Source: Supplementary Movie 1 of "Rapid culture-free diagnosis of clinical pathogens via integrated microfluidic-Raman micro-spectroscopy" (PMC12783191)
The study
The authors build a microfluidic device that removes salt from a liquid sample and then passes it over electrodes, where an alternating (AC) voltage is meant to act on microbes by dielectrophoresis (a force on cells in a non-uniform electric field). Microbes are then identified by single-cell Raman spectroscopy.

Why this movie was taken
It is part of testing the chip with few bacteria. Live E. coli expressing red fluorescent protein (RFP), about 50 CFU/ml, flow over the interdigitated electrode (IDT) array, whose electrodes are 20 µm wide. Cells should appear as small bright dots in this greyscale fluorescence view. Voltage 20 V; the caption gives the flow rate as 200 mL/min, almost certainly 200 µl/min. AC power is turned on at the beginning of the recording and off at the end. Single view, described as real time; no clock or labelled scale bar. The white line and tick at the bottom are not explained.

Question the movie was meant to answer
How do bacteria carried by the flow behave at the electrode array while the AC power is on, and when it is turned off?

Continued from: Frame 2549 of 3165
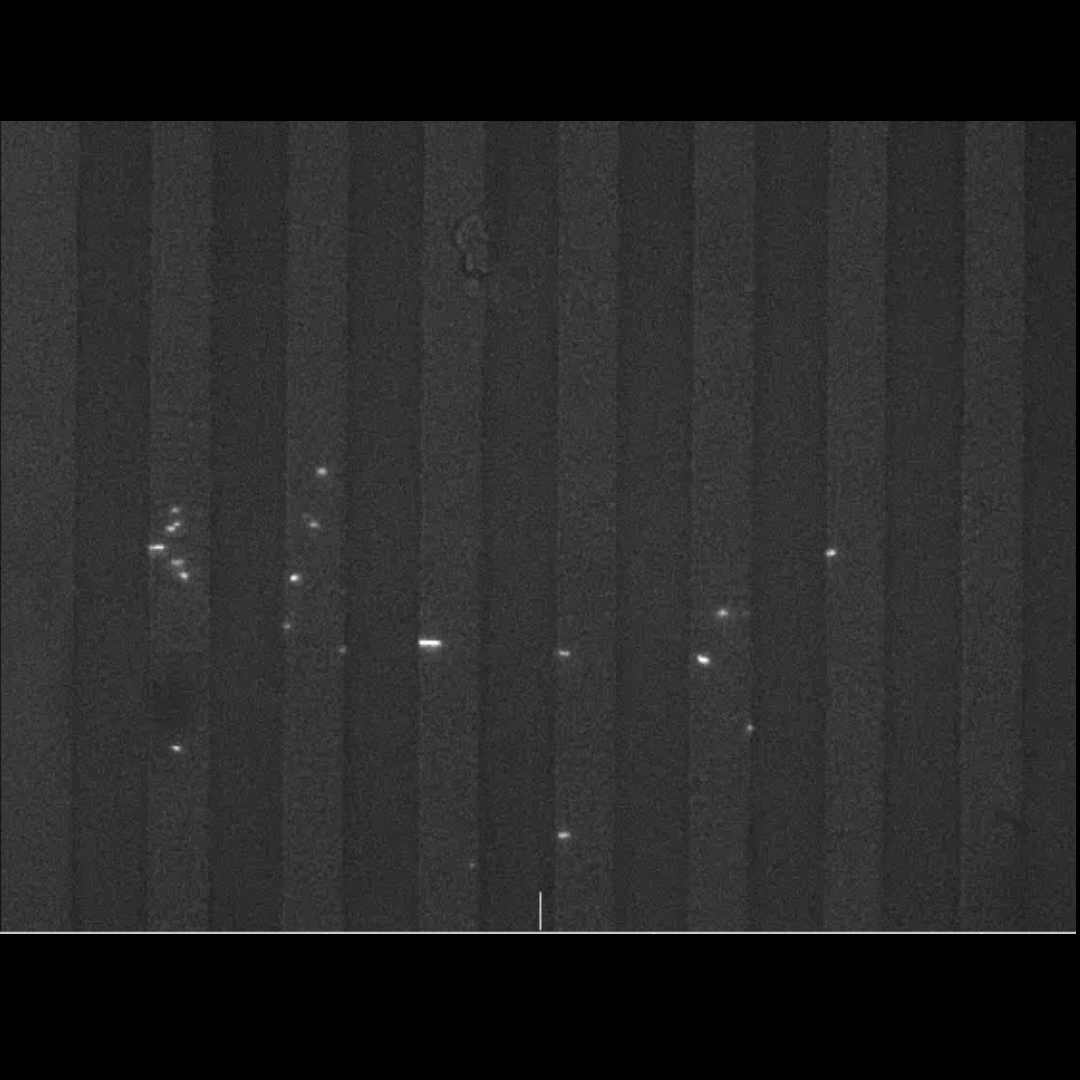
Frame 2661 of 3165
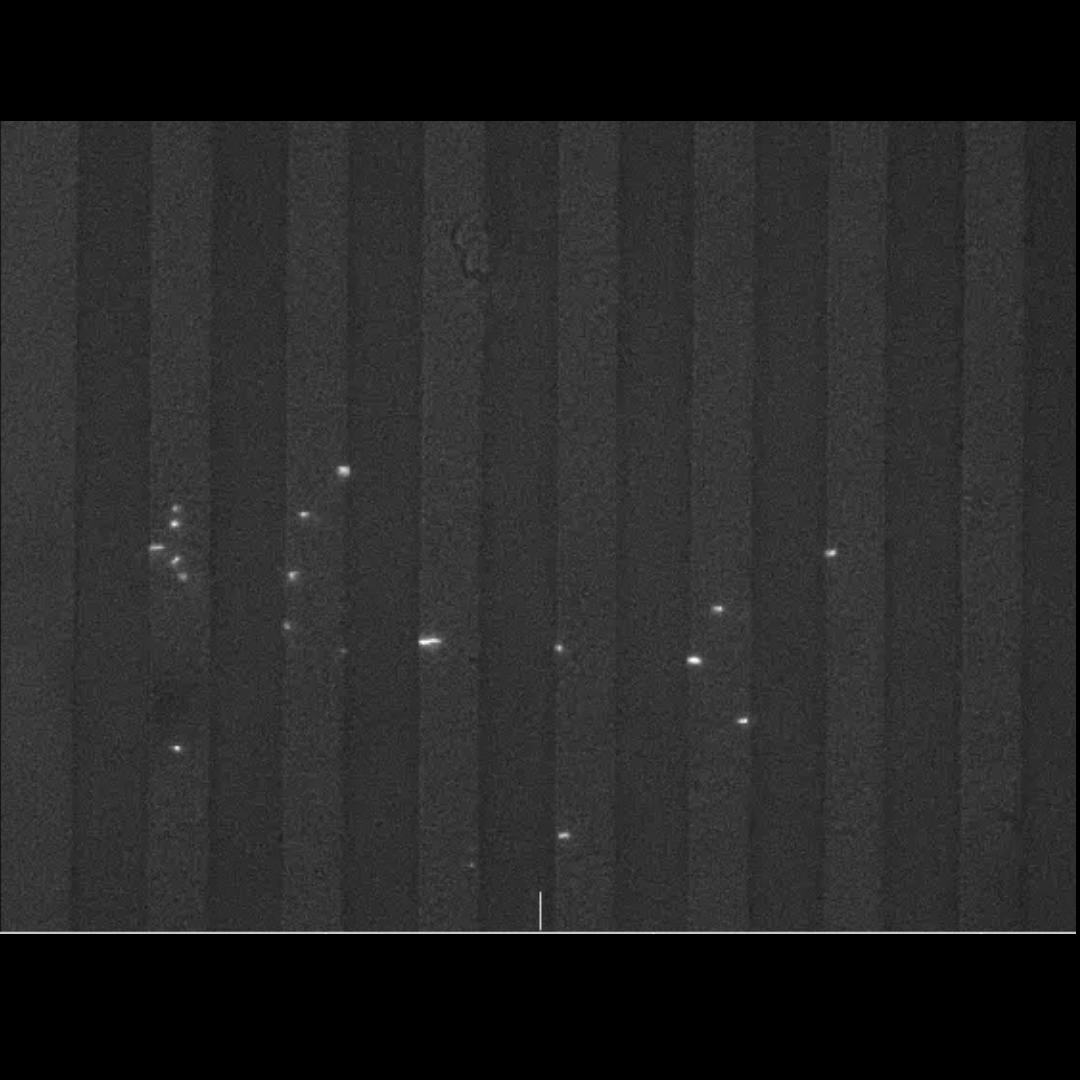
The trap keeps its E. coli without a clear arrival or escape, and several cells work their way to electrode edges. The uppermost second-stripe cell, mid-stripe through frame 2624, jumps about 7 µm to the far edge by frame 2642, where it first looks dim and then bright at 2661. On the fourth and fifth stripes, one cell each moves 2 to 3 µm to the near edge. Edges on both sides therefore act as resting sites, as expected for positive dielectrophoresis.

The dim far-edge cell on the fifth stripe brightens sharply by frame 2605 without changing place much. Its earlier dimness was probably tilt or depth rather than a poorly expressing cell, which makes the crossing-plus-new-arrival reading more plausible.

The longest rod shows a slight kink near its middle from frame 2568, so it is probably two cells end to end or one dividing. The touching pair on the first stripe turns lengthwise, then looks like one spot from frame 2642, probably overlapping again. Nothing suggests that power is off.

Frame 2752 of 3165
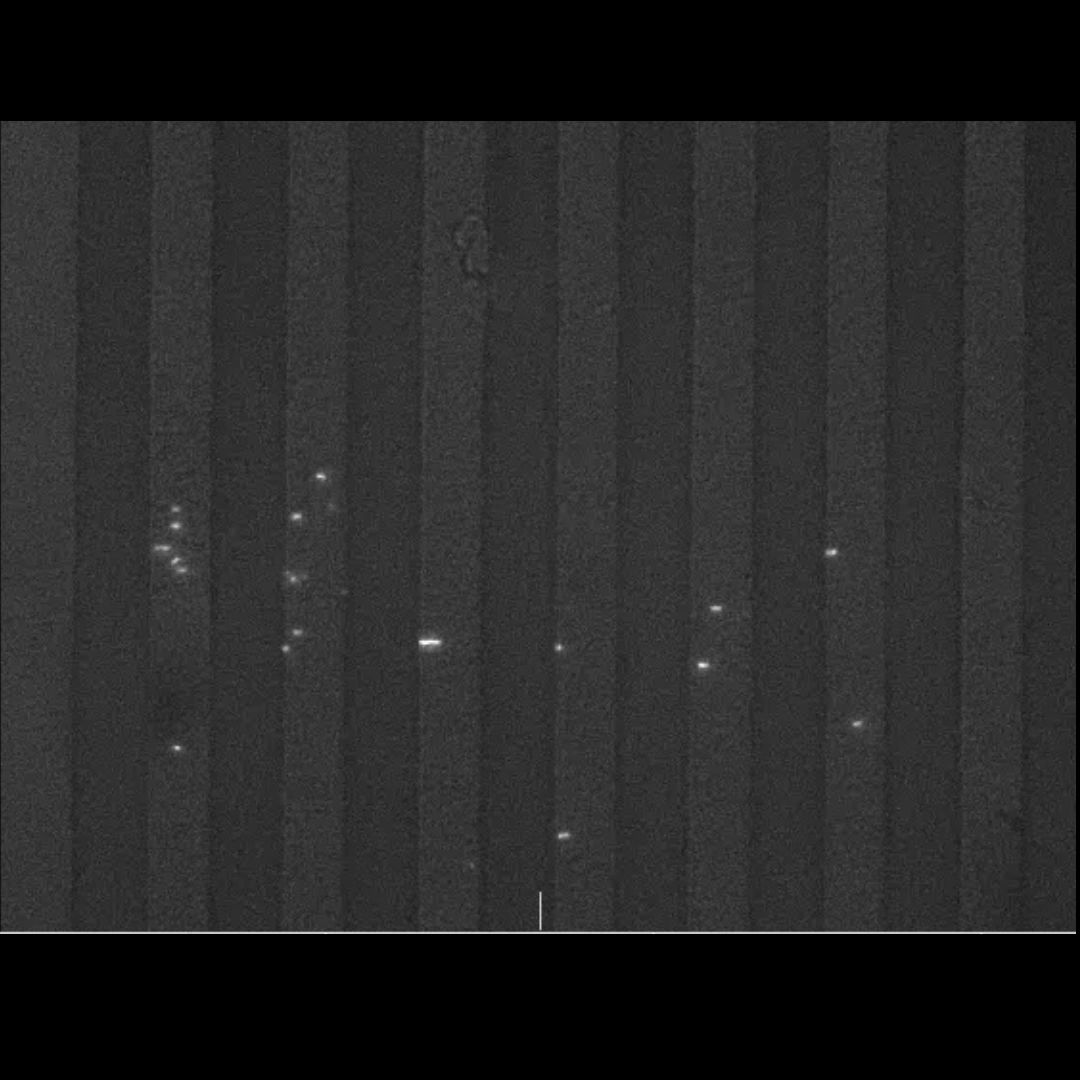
The trap now loses its grip on one E. coli, but the next electrode probably catches it. By frame 2677 the far-edge cell on the fifth stripe has gone, and a cell lies about 33 µm away over the sixth, at nearly the same level, where it stays. Loss plus a new arrival would look similar, but the swap occurs within a few frames. The direction matches the earlier hops and flow entering from the first-stripe side; because only this cell jumps, local escape is more likely than power-off.

On the second stripe, the low far-edge cell disappears between frames 2701 and 2707 as a spot appears at the near edge at the same level, so it probably crossed about 17 µm against the presumed flow. It now rests beside the dim near-edge cell, which has edged inward, so the two spots there do not require a new capture. The faint far-edge cell higher on this stripe stays where it was. The uppermost cell leaves the far edge after frame 2743 and moves about 6 µm inward, so edge resting is reversible.

On the first stripe the two lower neighbours merge around frame 2701 and separate by 2719, so they overlapped without loss; the former end-to-end pair still appears as one spot. The longest rod now looks straight, so its kink was weak evidence for two cells.

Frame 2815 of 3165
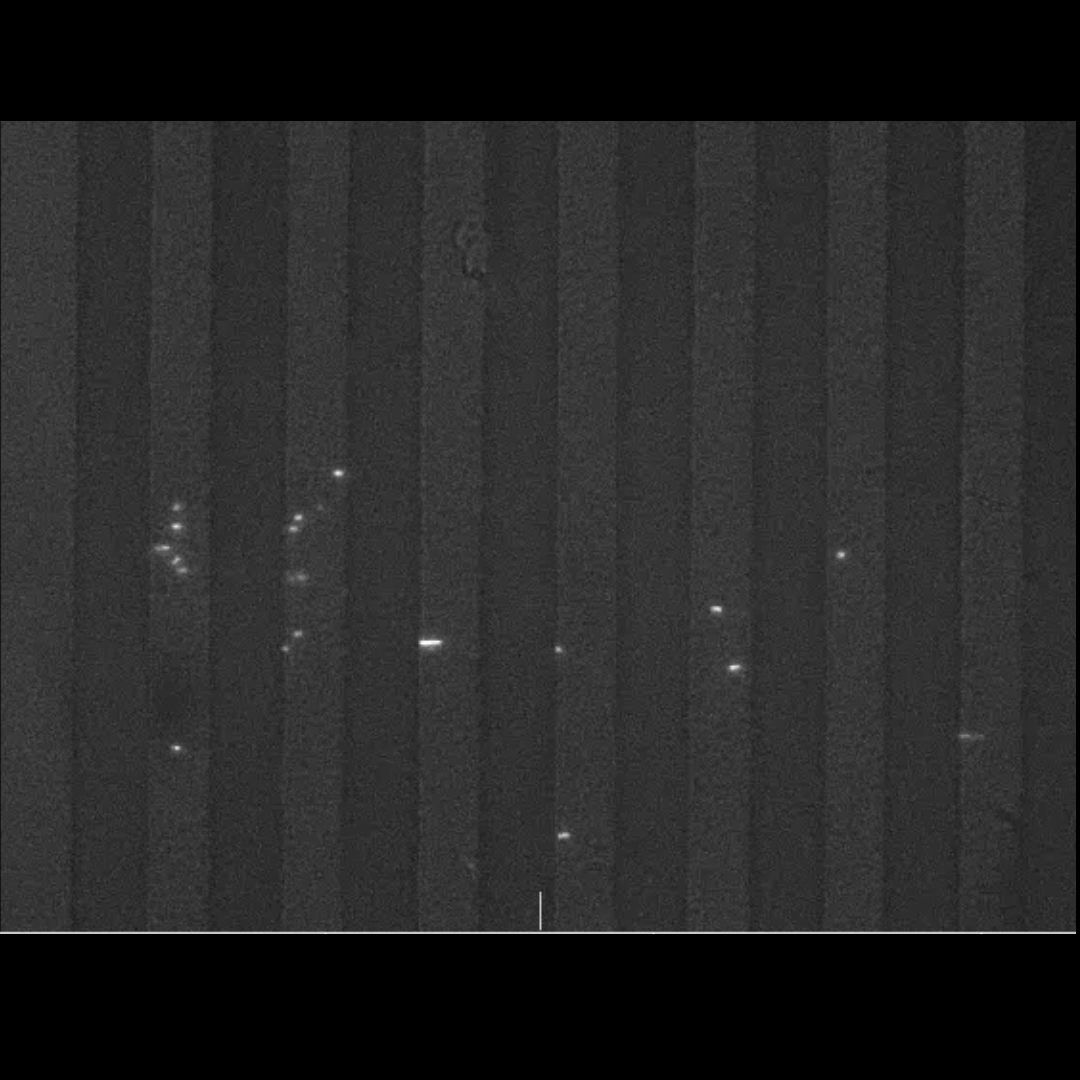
The trap loses hold of the same downstream E. coli again, and the next electrode probably catches it. This is the cell that apparently hopped from the fifth stripe. It slides toward the far edge of the sixth by frame 2767, then leaves, and by frame 2779 a cell sits about 26 µm further on, at the near edge of the seventh, at almost the same level. A repeated hop in one direction strengthens the recapture reading, and the brief view of both positions at frame 2773 is probably blended motion. By frame 2815 it is a dim smear, so its hold there is uncertain.

Others yield the same way without escaping: the lower fifth-stripe cell moves about 11 µm inward by frame 2794 and stops, the remaining sixth-stripe cell moves about 3 µm, and the uppermost second-stripe cell returns to the far edge. Shared drag could explain this, but the longest rod and first-stripe group stay fixed, arguing against power-off.

On the second stripe a new spot appears by frame 2815, about 4 µm from a cell that has not moved, so it is probably a new capture and brings the count to about twenty-two. The doubled smear lower on that stripe changes shape from frame to frame and is better read as one cell jittering rapidly.

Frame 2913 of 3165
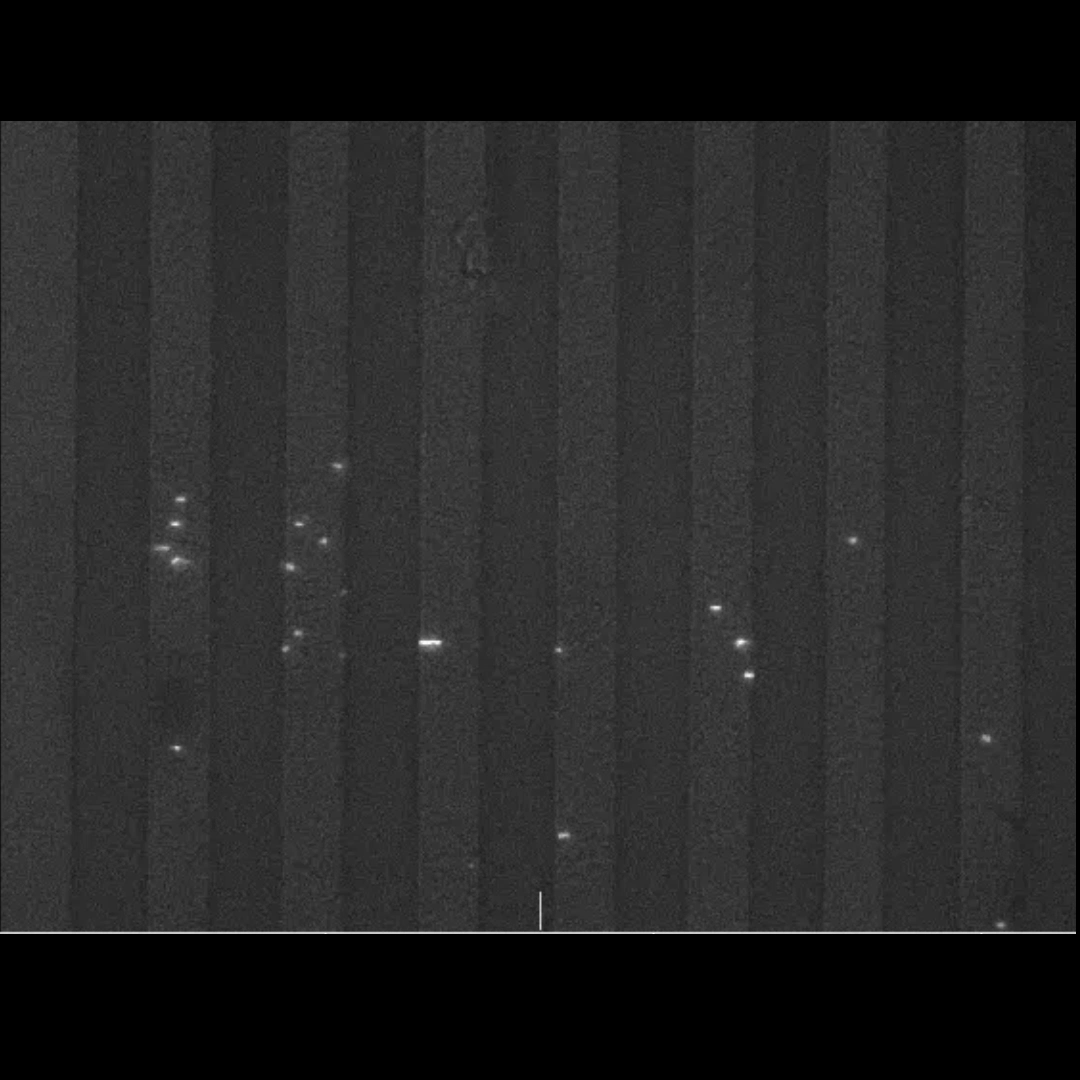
The trap is still capturing E. coli well into the array, and the twice-dislodged cell is now held. That cell sharpens from a smear into one spot on the seventh stripe by frame 2831 and stays there, so my doubt about its capture is resolved. A newcomer stops much lower on that stripe by frame 2869. Another appears by frame 2848 beside the lower fifth-stripe cell. A third, dim, settles at the far edge of the second stripe by about 2880, so about twenty-five are held.

The two fifth-stripe neighbours stay about 5 µm apart until after frame 2897, then separate to about 11 µm, one on each side of their former position. Cells polarized across the stripe should repel when side by side, which fits, though local swirling could also part them. This is far too fast for division.

On the second stripe, one of the close upper pair crosses to the far edge by frame 2857, then drifts back inward; the two now move separately, which confirms two cells. The smear below becomes a single spot near the edge, favouring one jittering cell. The longest rod has not moved, so power is probably still on.

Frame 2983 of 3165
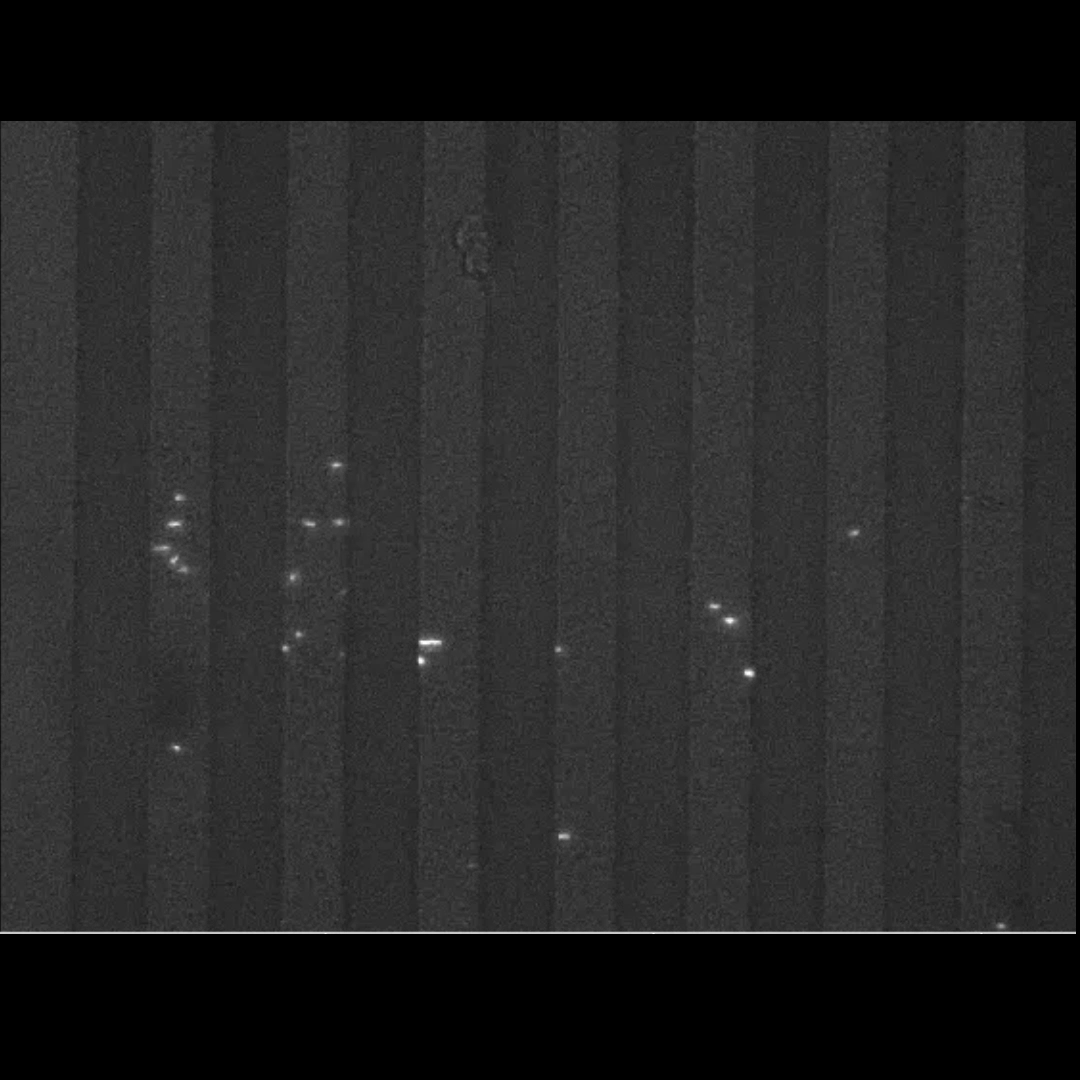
The trap loses one E. coli from view while still catching another. The twice-dislodged cell on the seventh stripe vanishes between frames 2935 and 2941 without reappearing, so calling it held was premature. It probably slipped downstream again, where any next electrode lies out of view. This cell may be weakly polarized or ride high above the array. The others stay, so one weak hold failed rather than the power.

By frame 2983 a bright newcomer sits at the near edge of the third stripe, about 5 µm along it from the longest rod. The rod is unchanged, so this is capture, not division, and both cells probably share the same strong edge field.

The middle fifth-stripe cell moves about 7 µm toward its upper neighbour, mostly before frame 2936 and again after 2971. On the second stripe, one cell shifts about 6 µm to the far edge. On the first stripe the two lower neighbours merge near frame 2911 and separate again by 2929, so both are still held; the former end-to-end pair remains one elongated spot.

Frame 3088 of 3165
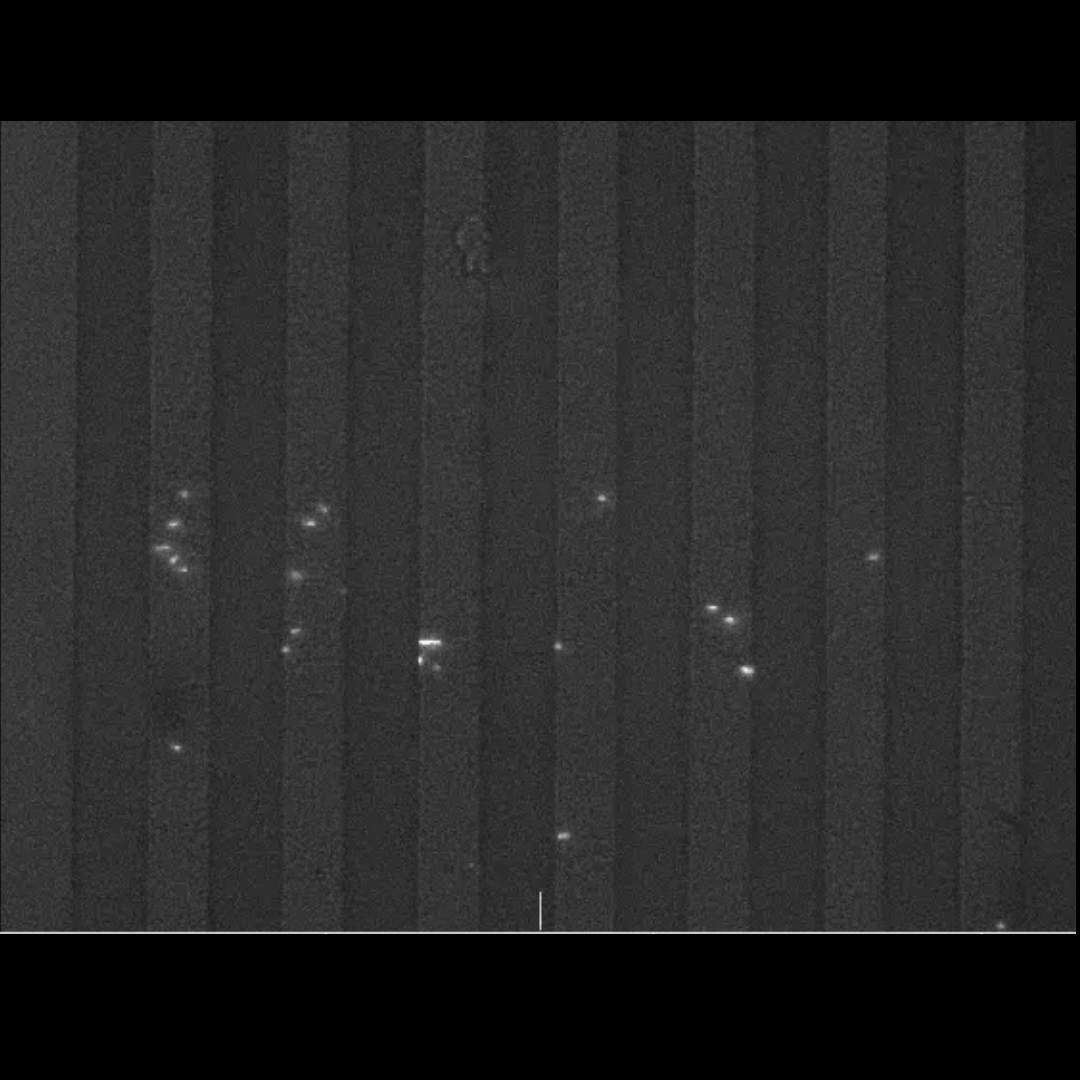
The trap loses its grip on a long-held E. coli, but downstream electrodes stop it again. The uppermost second-stripe cell, still at the far edge in frame 3013, is gone by 3019 when a cell sits on the third stripe. By 3031 that position is empty and a cell sits on the fourth, the two hops being roughly 37 and 32 µm. It then stays there, shifting toward the far edge. This is strong support for release and recapture, and for flow from the first-stripe side. Because a different cell now hops, slipping is not peculiar to the one I guessed might be weakly polarized.

A dim cell probably does the same. The faint cell low on the far edge of the second stripe is gone by about frame 3025, and a dim spot appears beside the longest rod on the third stripe at 3031, at nearly the same level, and persists. A new arrival would look similar. Another dim spot appears at the near edge of the first stripe by about 3073, probably a new capture.

The second-stripe cell at the upper far edge instead moves about 6 µm inward, while the sixth-stripe cell shifts toward the far edge and then along it, so local forces differ. Most others hold, so power is probably still on.

